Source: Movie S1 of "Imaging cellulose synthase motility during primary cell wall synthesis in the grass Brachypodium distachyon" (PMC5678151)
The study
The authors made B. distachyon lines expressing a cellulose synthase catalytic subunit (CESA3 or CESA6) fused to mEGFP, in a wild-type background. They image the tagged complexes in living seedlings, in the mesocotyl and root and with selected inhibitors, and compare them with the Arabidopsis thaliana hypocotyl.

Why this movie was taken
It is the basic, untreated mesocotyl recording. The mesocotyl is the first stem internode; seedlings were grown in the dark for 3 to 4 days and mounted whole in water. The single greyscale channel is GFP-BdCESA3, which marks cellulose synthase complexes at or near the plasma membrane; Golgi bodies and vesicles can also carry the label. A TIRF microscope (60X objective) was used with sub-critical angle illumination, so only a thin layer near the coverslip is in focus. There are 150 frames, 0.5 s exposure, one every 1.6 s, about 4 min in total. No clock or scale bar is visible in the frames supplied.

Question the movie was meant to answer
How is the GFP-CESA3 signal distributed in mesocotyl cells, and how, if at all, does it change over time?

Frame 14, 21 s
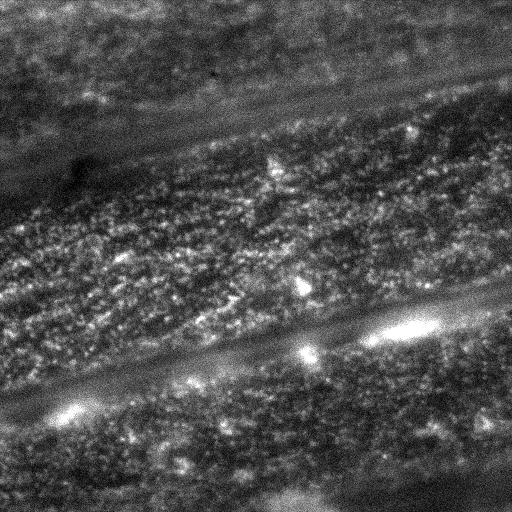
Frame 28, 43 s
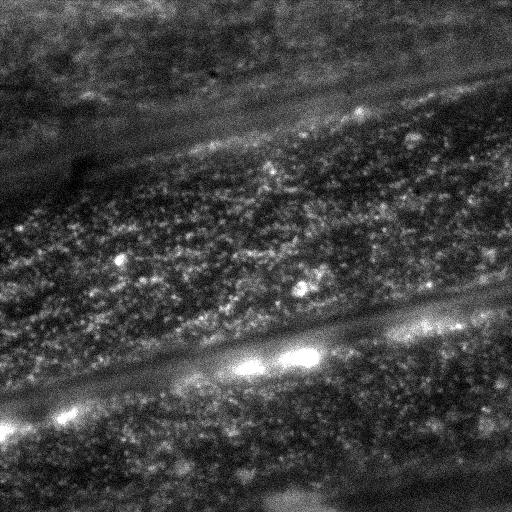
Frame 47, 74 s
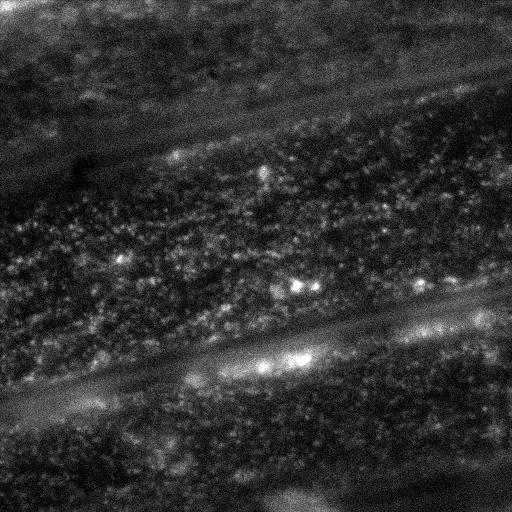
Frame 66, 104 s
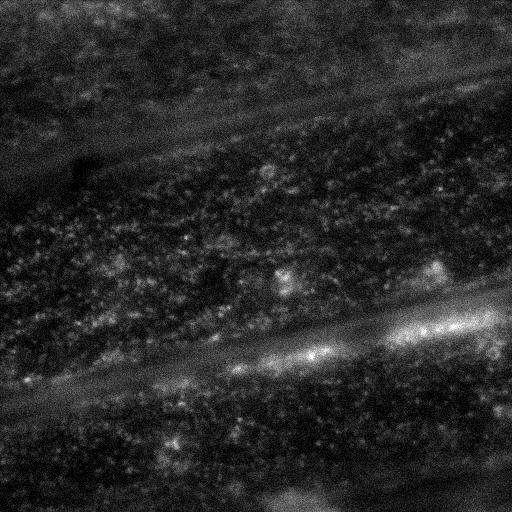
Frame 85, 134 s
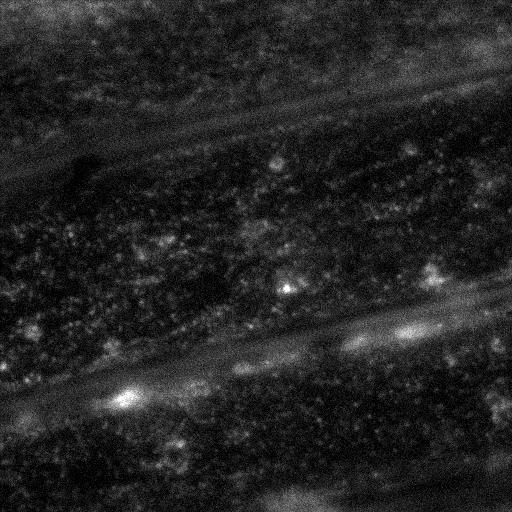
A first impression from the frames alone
A third GFP-CESA3 class: bright, small puncta that stay fixed for tens of seconds and then vanish. Seen: besides the sliding row puncta and the fast large bodies, several isolated sharp puncta hold one spot and then disappear. Approximate visible intervals are 13-54 s near the lower border, 101-115 s and 128-142 s deeper in the cell, 155-176 s and 147-178 s in mid-cell, and 190-230 s in mid-cell. The notes picked out only a few of these. Known: in Arabidopsis, delivery vesicles pause at the cortex before a complex starts to move, and small CESA compartments can be held at the cortex. Inference: these could be tethered vesicles or small CESA compartments, stalled complexes, or newly arrived unbleached complexes. A complex at the measured pace would shift only about a quarter to half a punctum width in 20-40 s, so fixed position alone does not separate these. Apparent appearance and loss are what make the class worth counting.

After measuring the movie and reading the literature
Bright spots switch on: probable arrivals, not proven
In one cell of a grass seedling stem, 24 small spots of tagged cellulose synthase switched on as bright as the unbleached spots at the start and stayed nearly still; they are probably fresh arrivals, but some ended abruptly and none was seen to start moving.

What is missing comes first. A delivered cellulose synthase complex should arrive, pause and then slide. Nobody can see that switch here, there is no vesicle or fusion marker, and played backwards the detector finds 15 disappearances against 24 appearances in the focused cell (p=0.20) and 22 against 11 in its neighbour. In the three inhibitor movies onsets never significantly exceed offs. Net arrival is thus not demonstrated by counting.

What is seen is still clear. In the focused cell 24 compact spots appear where there was little signal; 18 of 24 rise in one or two frames and raw crops show the best ones plainly. Their amplitude, 24-57, brackets the frame-1 median of 39, while late ordinary puncta have fallen to about 12 as the cell bleaches. They drift only one to three pixels in tens of seconds. Of the reader's intervals, only 190-230 s matches well.

The likeliest reading is cargo newly come from inside, not yet bleached (about 60%). That makes these spots stand out without needing a third kind of particle. The reader's word 'vanish' deserves part credit, however. An averaged trace looked like bleaching, but single traces favour a step-off in 13 of 21, against 15 of 51 starting puncta (p=0.016). With a free drop width, 7 of 21 fall within four frames, 7 over 4-15, and 7 slowly. Some may be vesicles that leave or fuse; ordinary late tracks end as abruptly (69 of 119), so the ending does not define a class.

On motion the evidence is split. Newcomers move less in 32 s than older residents in the untreated, oryzalin and latrunculin movies, but not less in DCB; in the untreated movie they equal the residents of the first frames (0.86 vs 0.83 px, p=0.71), and nothing speeds up later. Large bodies are not enriched at birth sites.

The paper mentions stationary particles and vesicles near the membrane, but quantifies neither brightness nor density; the figures of this experiment, 2 and 4-7, give images and speeds only, and the supplement gives captions. The nearest opened work is in Arabidopsis: arrival, an 81 s pause, then movement, with about 10% failures. What is left as new is small: 24 candidate arrivals in one grass cell, of a known kind, in a limited search. Pre-bleaching the cortex, longer recording and an exocyst or Golgi marker would decide.

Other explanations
1. Tethered vesicles or small CESA compartments (SmaCC/MASC) that leave, abort or fuse and disperse: 25% as the main class, and likely for a minority. For: 7 of 21 drop within 4 frames, 13 of 21 step-favoured. Against: 7 of 21 fall slowly; step-like ends are equally common in ordinary later tracks (69 of 119), so abrupt loss is not special to them. One channel cannot separate this from rival-free arrival.
2. Ordinary puncta plus noise or GFP blinking: about 5%. Against: from ~0.14 to 0.8-1.0 of full amplitude, 10-47 frames long.
3. Golgi fragments or large bodies mistaken for puncta: about 7%. For: 3 of 24 broad; bodies overlap several traces. Against: no proximity excess.
4. Focus or drift: about 3%. Against: asynchronous isolated onsets, stable registration.
5. A distinct third class (reader's headline): not supported. Brightness equals frame-1 puncta, displacement equals starting residents (p=0.71), end shape equals later ordinary tracks (p=0.81); but end shape differs from the frame-1 cohort (p=0.016), so it is not fully excluded.

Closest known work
Nearest opened: PMC8745698 (passages), Arabidopsis: CESA vesicles arrive, hold still (81 +/- 31 s), then move; about 10% fail to move on; FRAP delivery 0.11 events per um2 per min. Same: arrival and tens of seconds fixed. Differs: the later movement is seen there and not here; different species. PMC10656550 (passages): Golgi-derived SmaCC/MASC on cortical microtubules as an intermediate station, Arabidopsis. PMC5768717 (passages): moss CESA imaging, vesicles excluded. PMC4906169: abstract only. Left as new: 24 candidate arrivals in one grass mesocotyl cell; no grass arrival or pause measurement was returned by the searches, which were limited.

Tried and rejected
Event counts as proof of arrival: rejected (24/15, p=0.20; 11/22; DCB 28/124). 'Vanishing is mostly bleaching', my first reading from averaged traces: withdrawn after single-trace fits (13 of 21 step-favoured). Shorter half-time than later ordinary tracks (24 vs 33 frames, p=7e-5) is biased, because those were required to last 20 frames. Regression speed suggested slower newcomers (1.97 vs 2.97 px/min untreated; lower cell the opposite, 4.52 vs 2.56, n=4); the fixed-window test removed the difference from starting residents. Golgi proximity: none. The planned drop-width comparison against later tracks failed in the script and is not reported. The p values are uncorrected, and events within a cell are not independent cells.

